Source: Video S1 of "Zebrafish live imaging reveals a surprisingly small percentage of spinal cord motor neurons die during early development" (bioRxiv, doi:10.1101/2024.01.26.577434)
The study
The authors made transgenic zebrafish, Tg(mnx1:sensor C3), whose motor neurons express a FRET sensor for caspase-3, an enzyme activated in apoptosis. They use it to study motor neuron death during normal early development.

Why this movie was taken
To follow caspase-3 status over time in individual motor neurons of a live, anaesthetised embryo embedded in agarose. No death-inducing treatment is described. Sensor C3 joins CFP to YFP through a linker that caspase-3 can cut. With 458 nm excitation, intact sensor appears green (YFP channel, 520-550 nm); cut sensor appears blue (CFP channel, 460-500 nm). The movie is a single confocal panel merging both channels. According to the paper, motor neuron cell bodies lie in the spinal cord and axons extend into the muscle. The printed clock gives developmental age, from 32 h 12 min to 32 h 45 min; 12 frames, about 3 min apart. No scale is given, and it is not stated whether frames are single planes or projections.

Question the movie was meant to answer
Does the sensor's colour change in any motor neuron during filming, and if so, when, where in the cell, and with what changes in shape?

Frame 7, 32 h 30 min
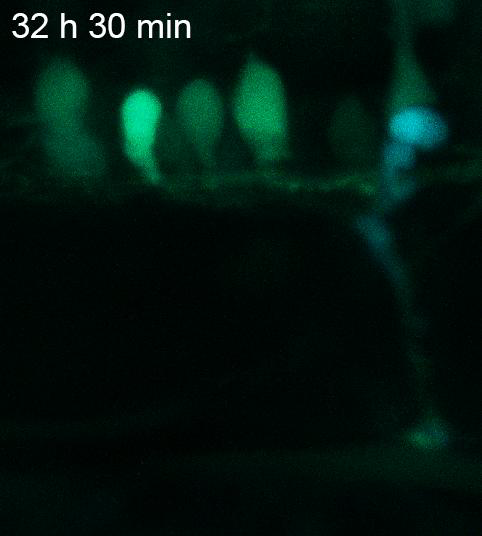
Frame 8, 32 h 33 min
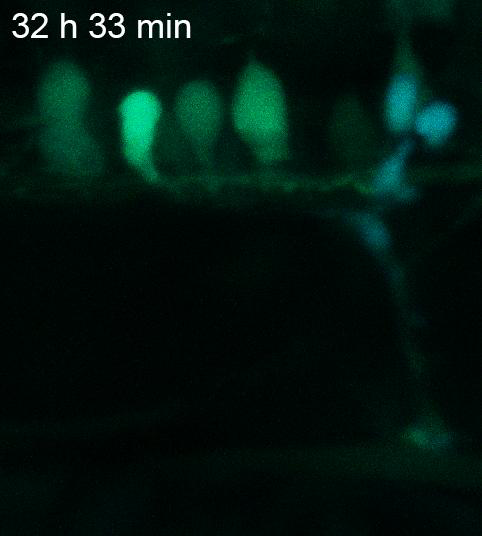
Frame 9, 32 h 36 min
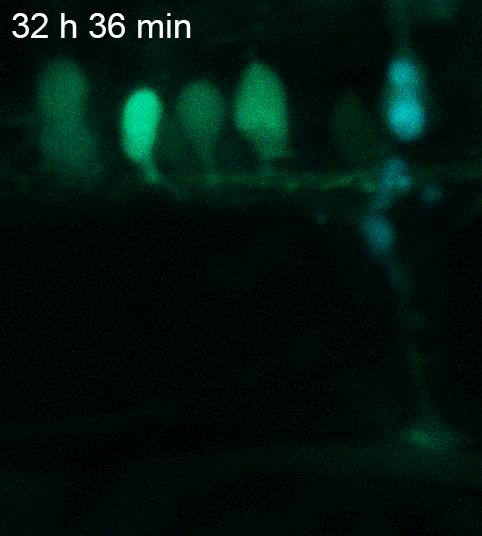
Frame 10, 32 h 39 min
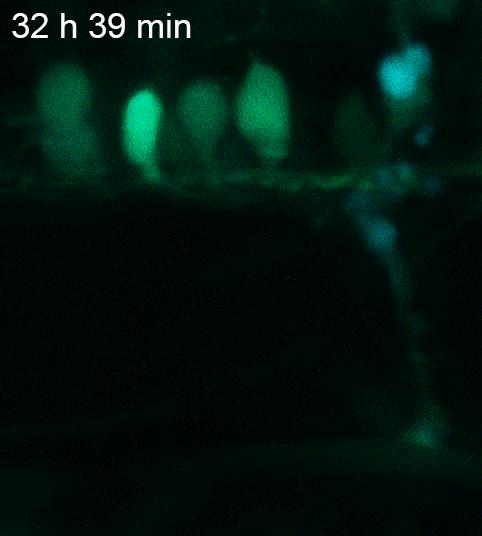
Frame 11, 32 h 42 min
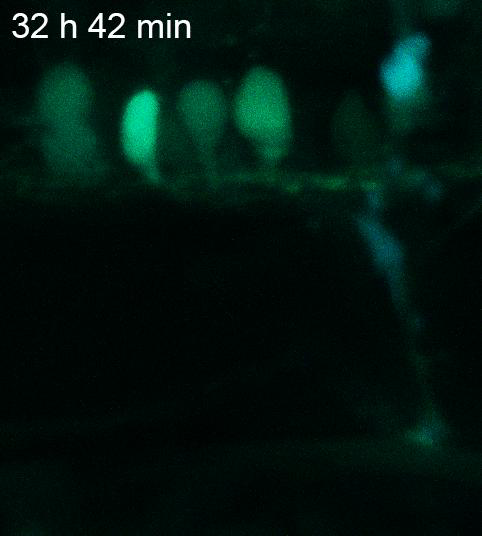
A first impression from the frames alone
Soma remnants travel away from the axon tract while the neighbours stay put. Seen: the CFP-dominated bodies begin beside the tract. They stack over the tapered neighbour at 32 h 36 min, lie clearly farther from the tract at 32 h 39 min and stay there. Other somata and the tract hold position, so this is not embryo drift. The sustained one-way displacement happens after the remnants separate visibly from the axon side. Known: phagocytes, including microglia and neural crest cells, can take up dead neurons. Inference: candidates are an unlabelled phagocyte, a neuroepithelial or radial process pulling the remnants, expulsion by neighbours closing the gap, or recoil along a remaining tether. The movie cannot choose among them.

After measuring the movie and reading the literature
Dying motor neuron's remains climb up the spinal cord
In one of two filmed deaths, nearly all of a zebrafish motor neuron's broken-up cell body moved about 10 micrometres away from the axon tract in 15 minutes while most neighbouring cells stayed still; in the other death only a small fragment moved that way, and what moves the remains was not seen.

What cannot be tested comes first: no other cell is labelled, there is no z information and only two deaths were filmed. The cause of the movement is therefore inference, and bulk movement is seen in 1 of 2 deaths.

In Video S1 a dying motor neuron turns blue, pinches into bodies, and its soma remnants leave their place. Between 32:30 and 32:45 they rise from y 132 to y 60, about 10 um by the bar in Fig 3A. Over all 12 frames the axon tract to the left stays at y 182-184, and the pale adjacent cell holds position from 32:30 on; three rostral somata stay within about 6.5 px. Brightness falls only about 8% and edges stay as sharp, so drift and focus do not explain it. By the end 97% of blue-dominated signal in the cord and tract window lies dorsally, up from 77%, partly because tract-level signal is lost.

Several measurements go against the first reading. The remnants keep rising after 32:39, by 1.8 um. The climb starts while a strand still points at them. The tapered neighbour cannot be said to stay put, since it is hidden and its visible part later reaches lower. An axon bleb moves 2.4 um the opposite way, as contraction or recoil might give.

Video S2 repeats this only in part. A fragment with 14-26% of the signal moves about 7 um dorsally with one reversal; the main remnant stays. Static figures show both dorsal and tract-level bodies.

The best explanation is passive carriage by surrounding cells, about 55%. Zebrafish epithelial arms push apoptotic targets in early embryos, and the authors found macrophages at 1 of 164 dead motor neurons. Contraction or tether recoil is the main rival, about 20%. Uptake by the tapered cell is weak but open: at 32:36 the bodies have green borders on several sides, at 32:45 mainly on the side facing that cell.

All five figures and the full text were opened. Fig 3A prints the movement up to 32:39; the text neither mentions nor measures it. Against the nearest paper opened, PMC13522565, what remains new is one displacement of motor neuron remnants in the spinal cord with no visible agent. The neural crest paper the authors cite could not be read. A neighbour-driven, macrophage-free route is possible at about 15%. Z-stacks every 30 s with neuroepithelial, neural crest and macrophage membranes labelled, over many deaths, would decide.

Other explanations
1. Apoptotic contraction, blebbing or recoil along a remaining tether, about 20%. For: strand present at 32:33, opposite movement of the axon bleb. Against: largest step and continued rise come after visible separation; a thin unresolved dorsal tether is not excluded.
2. Macrophage or microglial uptake and carriage, about 12%. For: reported speeds of 1.5-2.7 um/min are sufficient. Against: 1/164 colocalisation, though from snapshots; described spinal engulfment took about 27 min, in fish from day 2 on. Not tested here.
3. Uptake by the labelled tapered neighbour, about 8%. For: at 32:36 the bodies lie within its outline with a green border on several sides. Against: at 32:45 the edge G/B is raised mainly on the side facing that cell and is 0.9-1.0 at left and top. Resolution-limited, without a known phagosome as positive control.
4. Drift, focus or tilt, about 5%. Against: fixed tract, stable sharpness and intensity.

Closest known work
Nearest: PMC13522565 (opened, passages). Same: in live zebrafish, non-professional neighbours move apoptotic targets by pushing protrusions. Differs: early-embryo surface epithelium with the protrusions imaged. Left as new: a similar-looking displacement of motor neuron remnants in spinal cord, one case, agent unseen.
PMC4553390 (opened, passages): microglia engulf UV-ablated zebrafish spinal neurons. Same: spinal neuron remnants cleared. Differs: laser-killed, labelled microglia, older fish; no directed climb found in the passages read.
PMC9674339 (opened, passages): microglial branches take up dying neurons in the zebrafish brain. Differs: brain, microglia.
Zhu et al 2019, neural crest phagocytes (cited by the source): not found in searches 19 and 24, guessed id unavailable; not read, so it could be closer than any above.

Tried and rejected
Drift and focus: rejected. The first tract finder hit its search limit; replaced in a check.
Bulk dorsal travel as a general rule: came out against, S2 main remnant stayed.
Uptake by the tapered neighbour: edge-colour test gives mixed results, greener on several sides at 32:36 but not all round at 32:45; not excluded.
Neighbour sliding into the gap: unmixing fails under bright remnants through over-subtraction and chroma compression; open.
Cannot be run on these files: carrier identity, z movement, direction over many deaths.

